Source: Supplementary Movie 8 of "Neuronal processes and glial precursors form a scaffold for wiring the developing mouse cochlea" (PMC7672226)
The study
Spiral ganglion neurons (SGNs) send peripheral processes from the ganglion towards the organ of Corti. The authors use fixed tissue and time-lapse confocal imaging of cultured embryonic mouse cochleae to study how these processes grow and what surrounds them.

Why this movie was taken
It is one of several two-colour movies filming neurons and glial precursors together, here at the wavefront, the most advanced part of outgrowth. The explant is from an approximately E14-E14.5 Neurog1CreERT2;Ai14;PLP-GFP embryo, with no experimental perturbation described. Red is tdTomato in a random, sparse subset of SGNs, so unlabelled processes may also be present. Green is PLP-GFP in glial precursors. Single panel after a title card. For the live imaging in general, stacks were taken every 7-14 min with a 60x lens at 37 °C. The printed clock is most likely hh:mm, as in the paper's figures; the last frame reads 04:54. No scale is given.

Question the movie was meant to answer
How do the SGN processes and the glial precursors each behave over time, and how, if at all, are their positions and movements related?

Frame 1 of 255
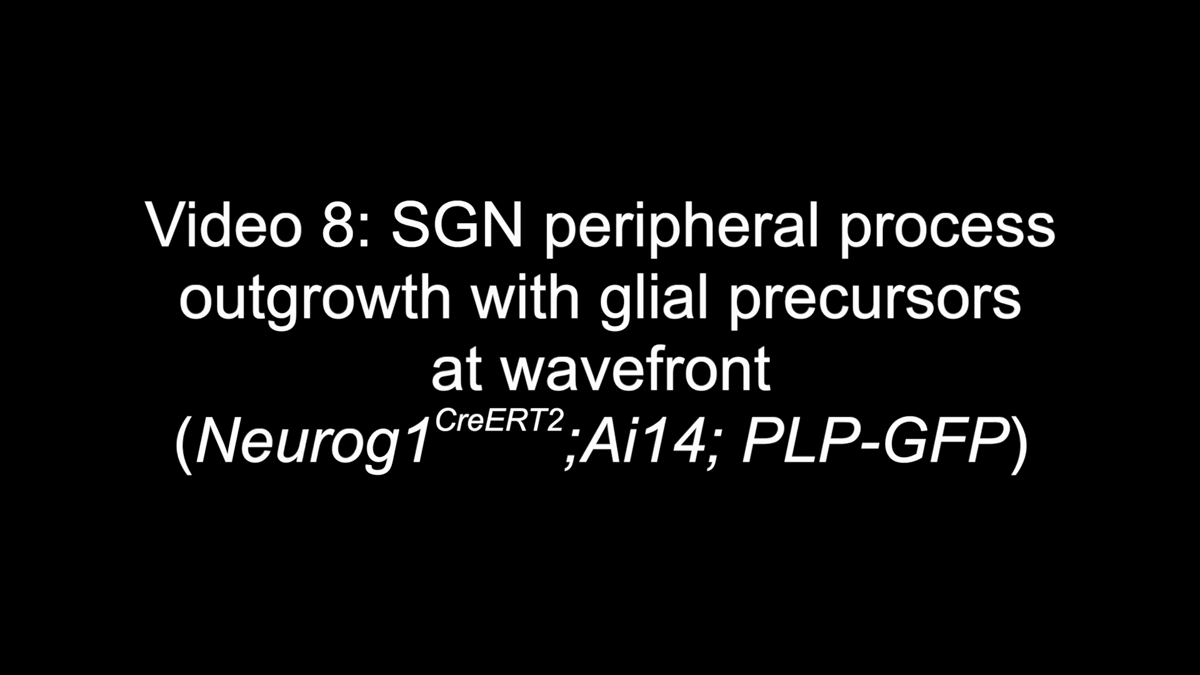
Spiral ganglion neurons are the bipolar cells that will carry sound information from cochlear hair cells to the brainstem. In the mid-gestation mouse cochlea, each sends a peripheral process out of the ganglion, through mesenchyme, towards the prosensory epithelium that becomes the organ of Corti. The process is led by a growth cone, where actin-driven protrusion, adhesion and microtubule advance produce extension, pausing or retraction. Around these neurons are neural crest-derived glial precursors, which later become Schwann cells and satellite glia. In many peripheral nerves, such precursors migrate along axons and depend on axonal signals such as neuregulin acting through ErbB receptors, but glia can also offer axons a substrate, so who leads has to be observed in each tissue.

Here tdTomato fills a sparse subset of the neurons, allowing single processes to be followed, and PLP-GFP reports the glial precursors. Filming at the wavefront tests whether growth cones advance ahead of glia, along them or behind them. A glial cell that seems to lead could still be touching an unlabelled process.

This opening frame is only the title card, naming the genotype and the wavefront, so it shows no cells and says nothing yet about their state.

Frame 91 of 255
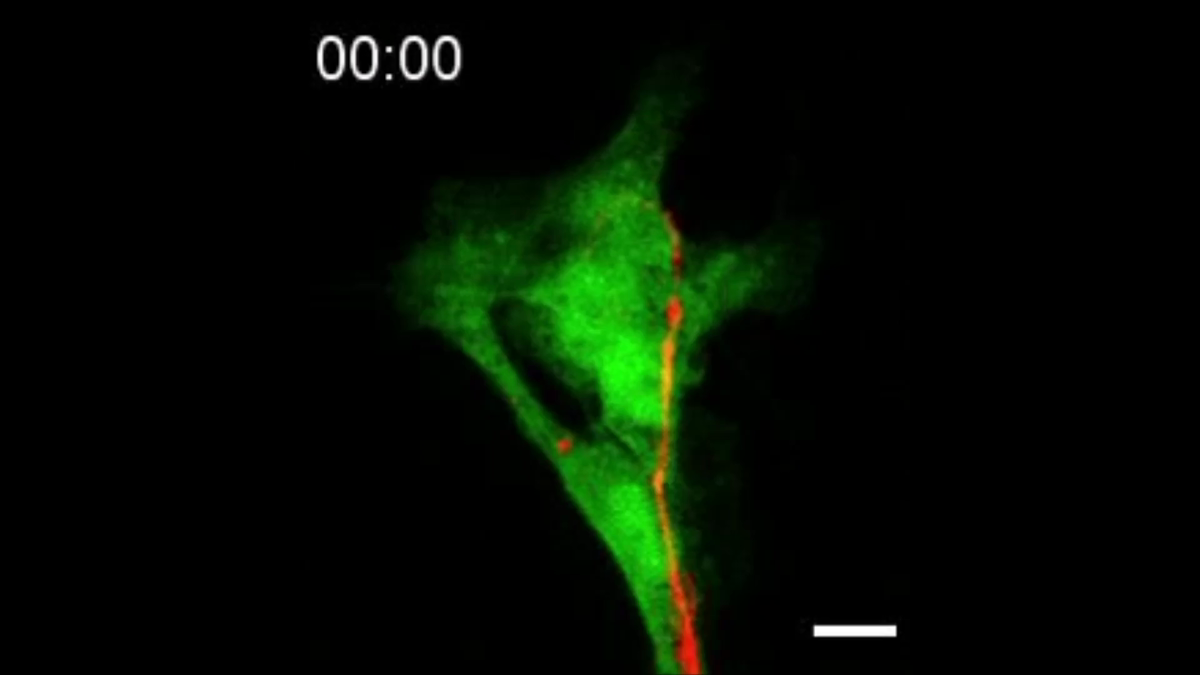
At the start of filming, the labelled SGN process and the glial precursors already share one track, and the glia reach further forward. The tdTomato process enters as a thicker strand, probably from the ganglion side and perhaps a small bundle. It thins as it runs along the flank of the PLP-GFP cells and has a swelling near its far end. A very faint thread curves from there across the glial surface, possibly a fine filopodium or the continuing tip.

The glia taper into a stalk beside the neurite, then fan out ahead into several broad, dim sheets. These look like lamellipodia, which in migrating cells are driven by branched actin and probe the substrate. The brighter regions are probably thicker cell bodies, likely of at least two cells.

The overlap suggests close contact, though projection could exaggerate it. One time point cannot show who leads, and unlabelled neurites may lie within the glial sheets. The isolated tdTomato spot on the side strand could be a neurite fragment.

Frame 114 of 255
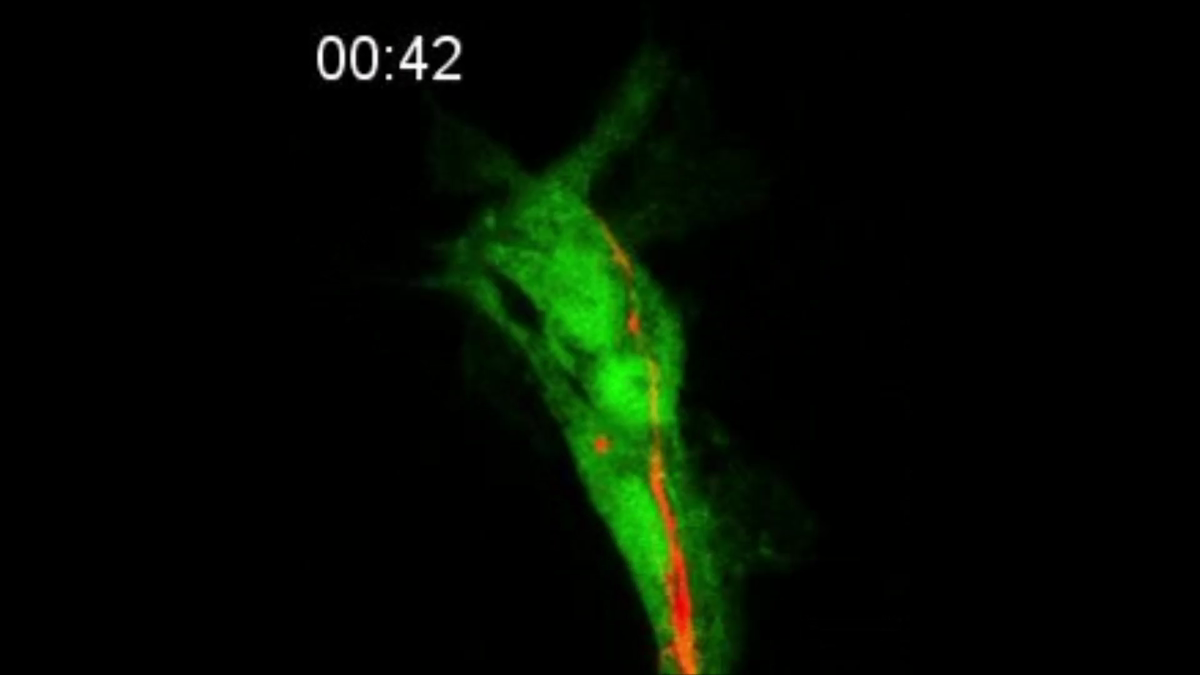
The glial precursors spend these 42 minutes exploring more than advancing. Their leading process shortens, then re-extends forward, while the broad side sheets fold in and thin new ones spread elsewhere, including beside the stalk. This turnover fits Rac/Arp2/3-driven protrusion with poorly anchored edges pulled back by actomyosin, though neither is labelled. Three bright, rounded glial bodies, more than the two I suggested, barely move forward, so protrusion has not yet become migration.

The SGN process stays within the glial territory. The faint thread noted earlier was probably its tip: it became a distinct hook curling back over the foremost glial cell, then disappeared, leaving a tapered end at the base of the glial leading process. The growth cone probably withdrew from its turn and reoriented, with little net advance. The neurite shaft also bends as the glia narrow, suggesting adhesion or shared tension. Glial protrusions still lead the visible neurite, but unlabelled ones could lie ahead.

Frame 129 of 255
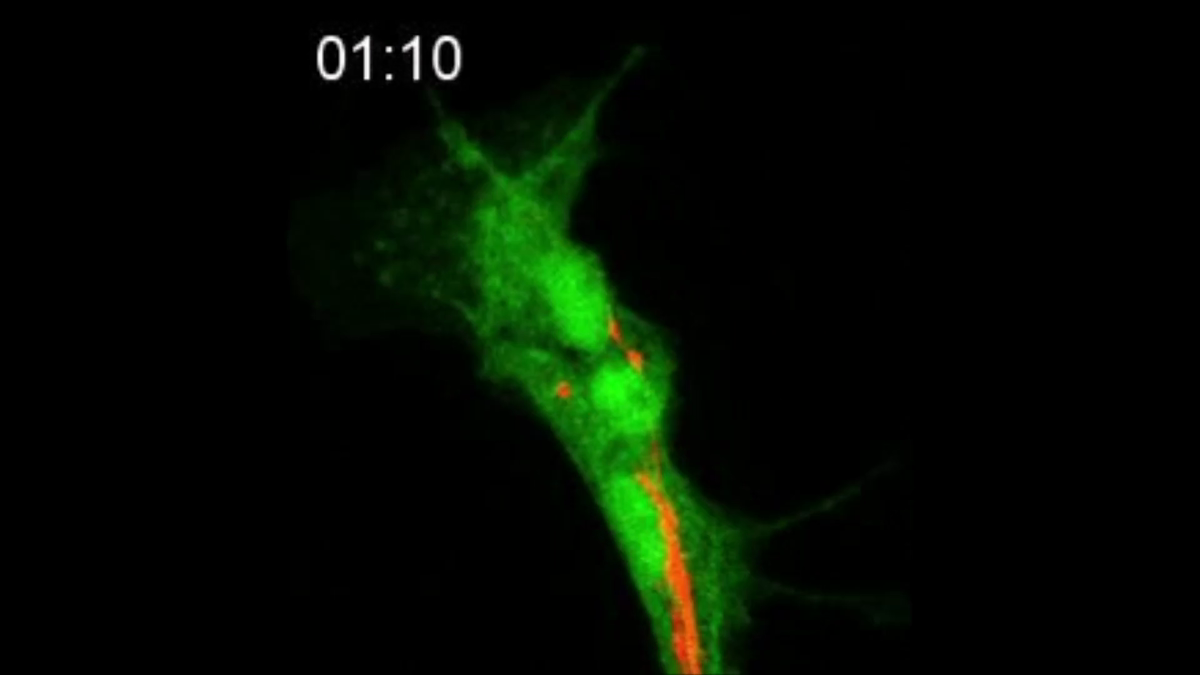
The visible SGN process is now withdrawing while the glia remain extended ahead. Its tip retreats in both halves of the interval, from the base of the glial leading process to beside the foremost glial body, so the reorientation I suggested did not become advance. The distal shaft becomes two swellings barely joined to the strand behind, consistent with actomyosin-driven retraction or local axon breakdown; a connection too thin to detect could remain. Behind, the thick strand frays and now ends bluntly beside a finer thread, possibly a second labelled growth cone arriving.

The glia keep remodelling without moving their bodies. The leading process thins to a spike, a broad sheet spreads from one flank, and slender processes replace the sheet beside the stalk. Glial protrusion therefore does not require this neurite's tip, though unlabelled ones may support it. The isolated tdTomato spot travels forward past stationary glial bodies, so it could be transported debris or the tip of a dim neurite.

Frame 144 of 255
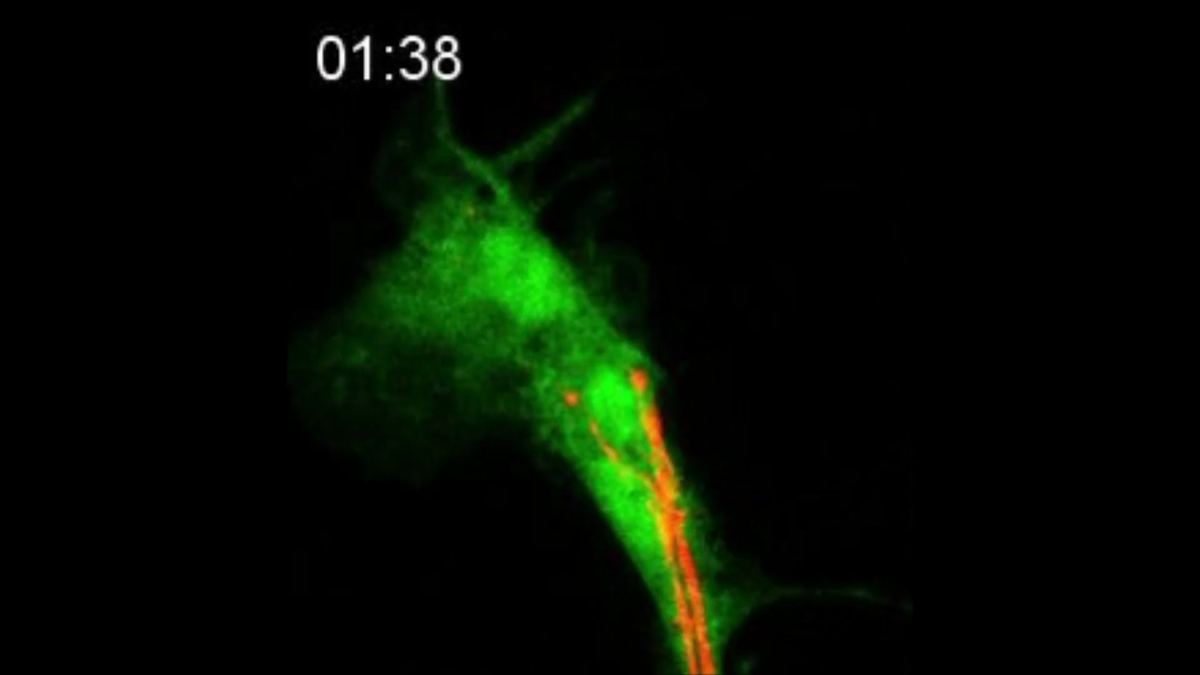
At least two SGN neurites are now resolved, and they behave differently on the same glia. The first tip keeps retracting along the second glial body. Its two swellings merge into one, which now caps a thick, continuous strand. That weakens my suggestion of axon breakdown: retrieved membrane and cytoplasm could thicken the shaft, or a follower may have advanced along it.

The blunt second ending noted earlier was probably a real neurite tip or branch. It extends and diverges around the opposite side of the same glial body, pointing towards the nearly stationary tdTomato spot, which could be its swollen tip beyond a dim segment. Neurites thus retract and grow simultaneously in one glial setting, suggesting local control of each tip.

The foremost glial body shifts modestly forward and sideways, opening a gap from the others, while its broad sheet spreads rearward along the same flank and one leading spike shortens. This begins cell-body translocation while the visible neurites remain behind, although hidden ones could still guide it.

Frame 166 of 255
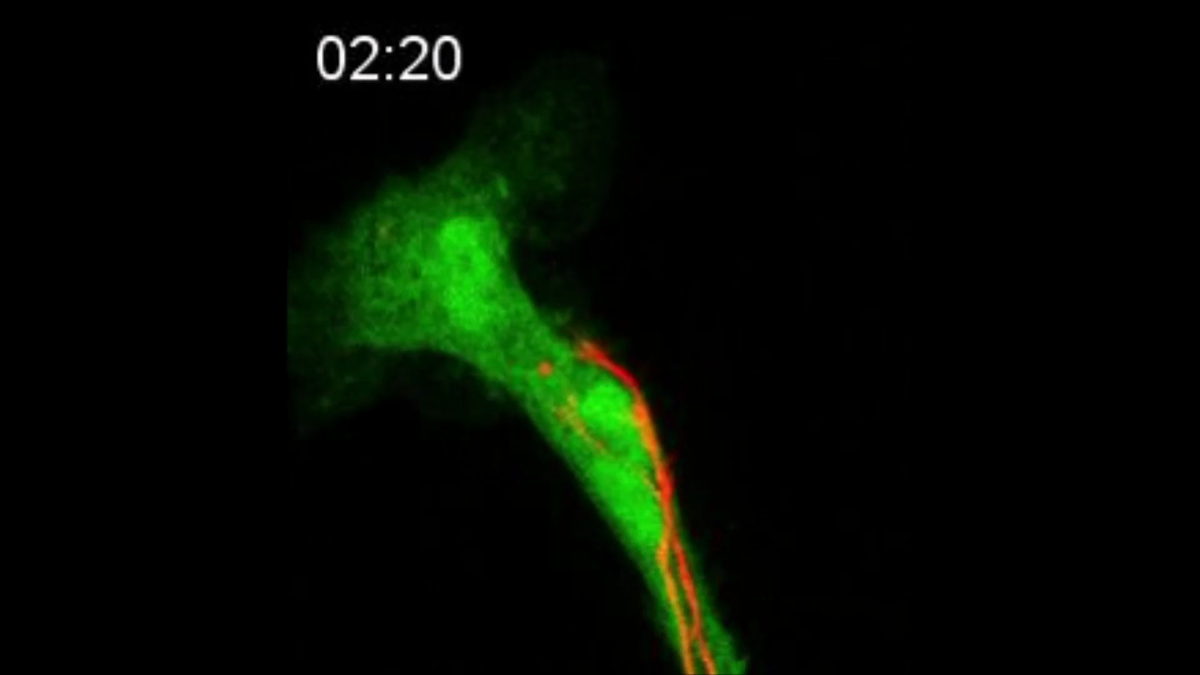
The retracting SGN neurite has reversed and is growing again, along glial cells already in place. Its swollen cap first opens into a small fork while a short side protrusion comes and goes on the shaft. The tip then sharpens, extends past the second glial body and bends closely around its front, onto the bridge towards the foremost cell. Growth cone rebuilding, with microtubules re-entering a newly adhesive tip, probably explains this. Following the curve suggests glial guidance, though a hidden neurite could define the same route.

The second neurite briefly swells at its end, then becomes faint and patchy without net advance. Its ending stays separate from the tdTomato spot, weakening my suggestion that the spot is its tip.

The foremost glial body shifts sideways by about half its length with hardly any forward gain, stretching the bridge. Its rearward sheet and leading spikes withdraw, while broad sheets spread on opposite sides of its front. It is probably testing directions while staying attached to the follower, still ahead of the visible neurites.

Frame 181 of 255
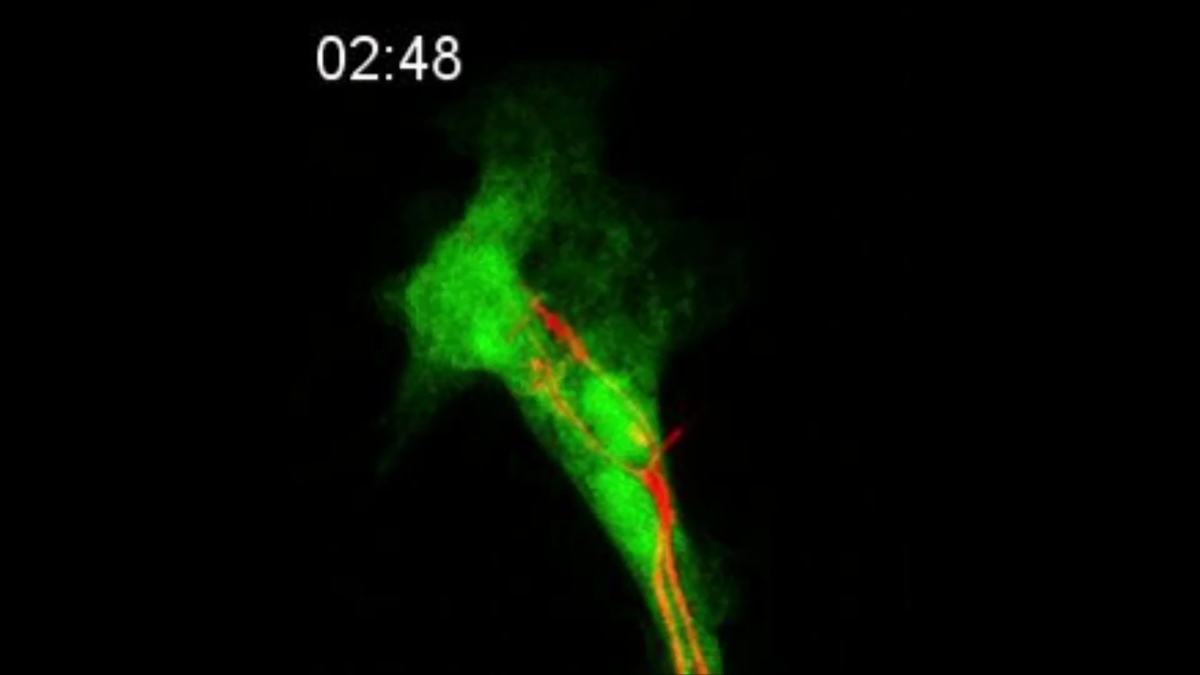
Both labelled SGN neurites now advance over glia that were already ahead of them. The first tip follows the edge of the glial bridge to the base of the foremost cell, ending in an elongated swelling on a thinner shaft, as a growth cone that has moved forward would. The second neurite becomes continuous up to the tdTomato spot and sends fine threads, probably filopodia, towards the same cell. The spot hardly moves while the neurite's end reaches it, so the neurite probably grew up to it. It could be membrane left behind and now rejoined, or this neurite's own swollen tip on a link that had been too thin to see.

Farther back, a short bud on the shaft lengthens into a spike pointing off the visible glia, while the strand stays thick only behind it. It could be a branch or a third neurite's tip, and it shows that protrusion does not strictly need a PLP-GFP surface.

The foremost glial cell withdraws its broad outer sheet, leaving a tapering tail, and keeps a forward process, while a faint sheet spreads beside the bridge on the first neurite's side. Its body slips back by about a third of its length and in towards the shared track, perhaps because the bridge is under tension. The gap therefore closes partly by glial retreat as well as by neurite growth.

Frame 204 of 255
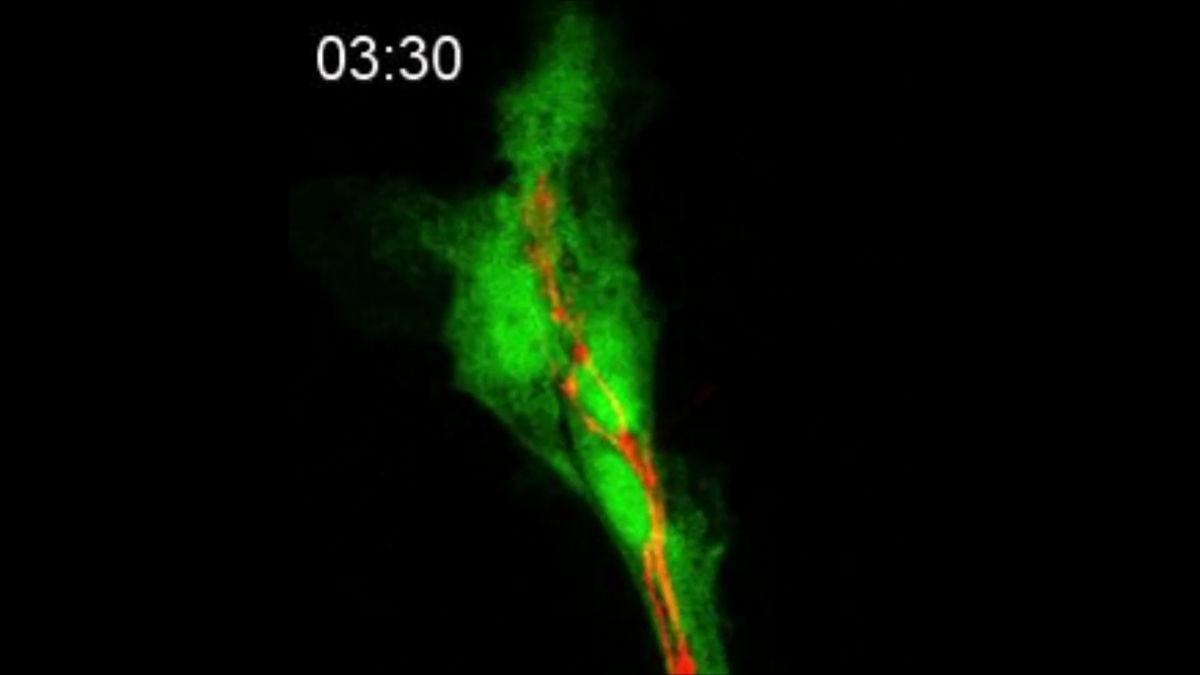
The first SGN neurite now grows steadily past the foremost glial body, covering about one body length in 42 minutes. Its tip follows that cell's inner border, beside the second cell's sheet, and broadens at the base of the glial leading process, as an advancing growth cone would. Adhesion to both glial surfaces probably supports this faster, straighter growth, although a hidden neurite could mark the same seam.

The second neurite loses ground. It first swells close against the first neurite, then its fine threads withdraw, its end becomes beaded, and it finishes as a swelling almost half a glial body length behind its earlier end. The two tips therefore again move in opposite directions on the same glia. The spike that left the glia disappears early, with only a faint thread farther out later, so it looks more like a transient probe than a stable branch.

The foremost glial body swings back towards the shared track as the second elongates forward alongside it. Its leading process meanwhile surges forward beyond the field and thickens in line with the neurite, while a thin sheet spreads sideways. The visible growth cone has overtaken the cell body, but glial protrusion stays well ahead of it.

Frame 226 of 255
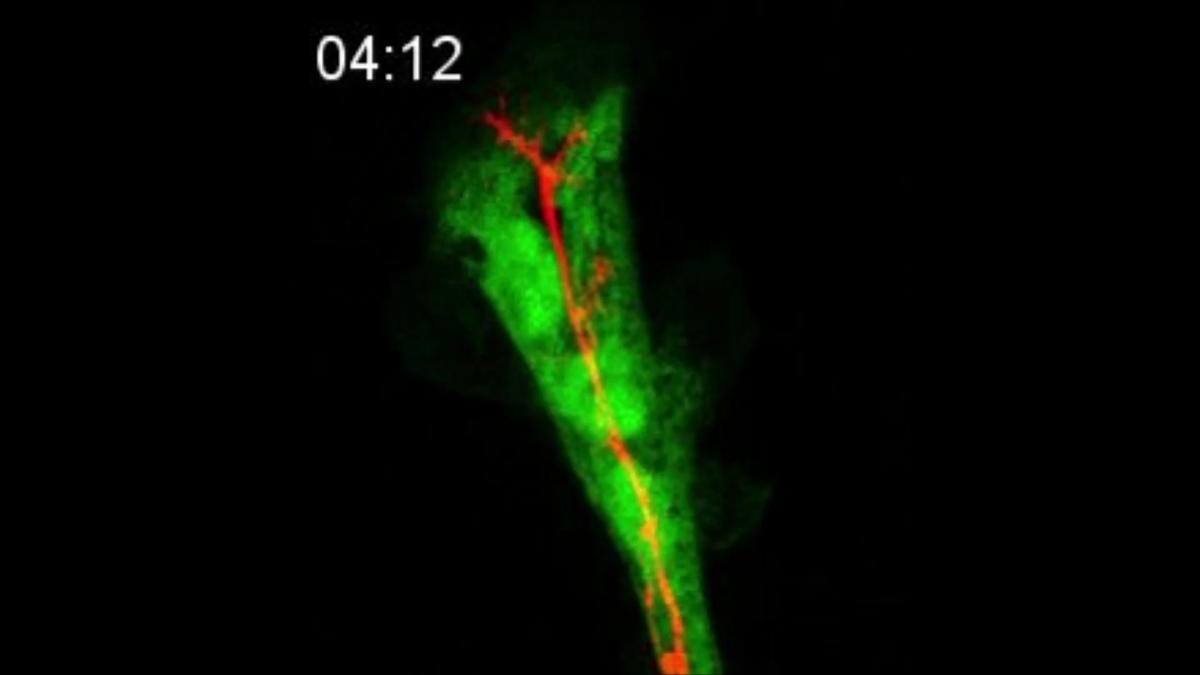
The leading SGN growth cone changes from steady extension to exploration as it nears the glial front. It first enlarges into a broad, brighter tip lying in a cleft of low PLP-GFP between glial processes, then becomes a compact fan with fine filopodia, and finally splits into two arms. The longer arm reaches over very dim glial sheet, and the shorter follows the remaining brighter glial spike. Such splitting probably reflects competing adhesion sites, with microtubules yet to consolidate one arm.

The foremost glial process meanwhile shortens and spreads into a wide sheet, which then largely thins or withdraws. The thick part of the glial front is now level with the growth cone, but a thin sheet still extends beyond both arms, so the glial lead shrinks to less than half without being lost. The foremost glial body advances by about 0.4 of its length and narrows, while the second does not gain. The group closes into a wedge around a straighter neurite, consistent with shared tension and adhesion.

The second neurite's separate path disappears into the first, through zippering or retraction. Ahead of that junction, a side process extends over the second cell's sheet and swells at its tip; it could be the second growth cone re-emerging or a new branch.

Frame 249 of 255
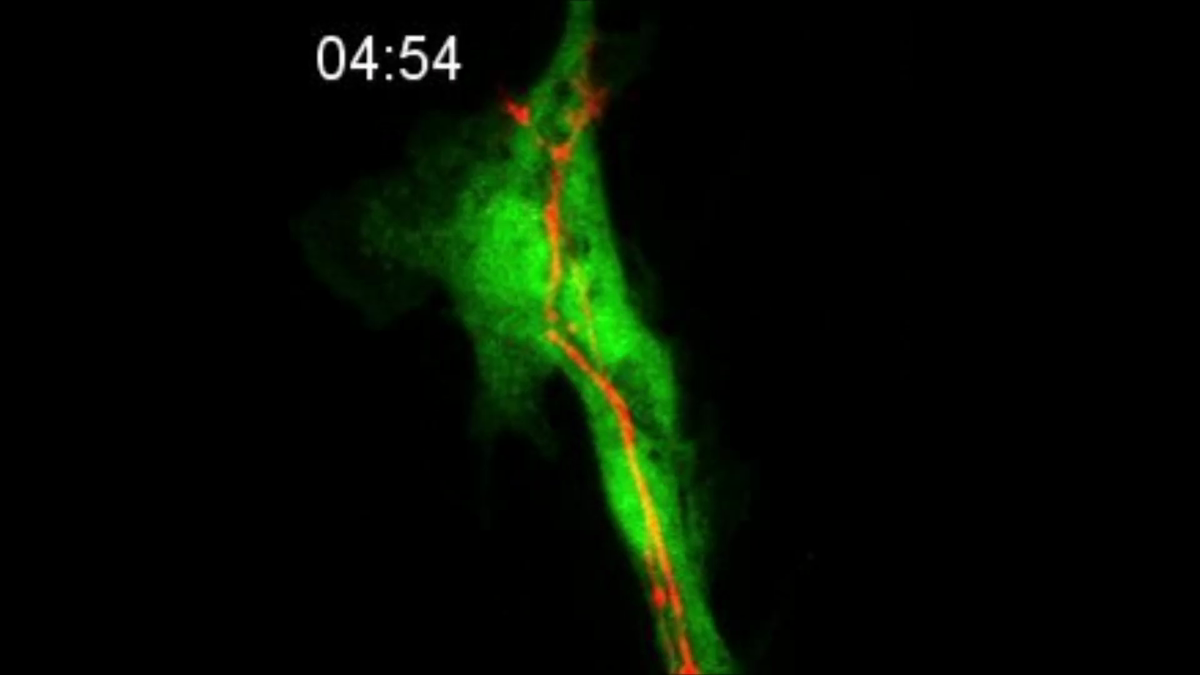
The SGN growth cone seems to be choosing the arm on the brighter glial process. The longer arm first reaches past the edge of the thin glial sheet, then shrinks to a compact remnant on a thin neck, while the other broadens and sends filopodia forward. Microtubule and membrane supply probably shifts to the better-anchored arm, though net advance is small.

Ahead of the visible neurite, the thin glial sheet gives way to a thicker process running beyond the field. It could belong to the foremost or second glial cell.

The second glial body moves forward by about 0.8 of its length, mostly in the first 28 minutes, and the foremost gains about a quarter. The foremost loses its tapered tail after gaps open in it, then spreads broad sheets sideways and rearward. Beside these bodies the single straight strand opens into two. The thicker one kinks sharply towards the foremost body and is almost interrupted at the kink; the thinner one keeps nearer the former straight course, and its junction shifts rearward. This favours two neurites unzippering over a new branch, but which is the first neurite is unclear. The kink could be a shaft pulled sideways by adhering glia, or the second neurite's own route showing again. Glia again extend ahead, but hidden neurites could still guide them.

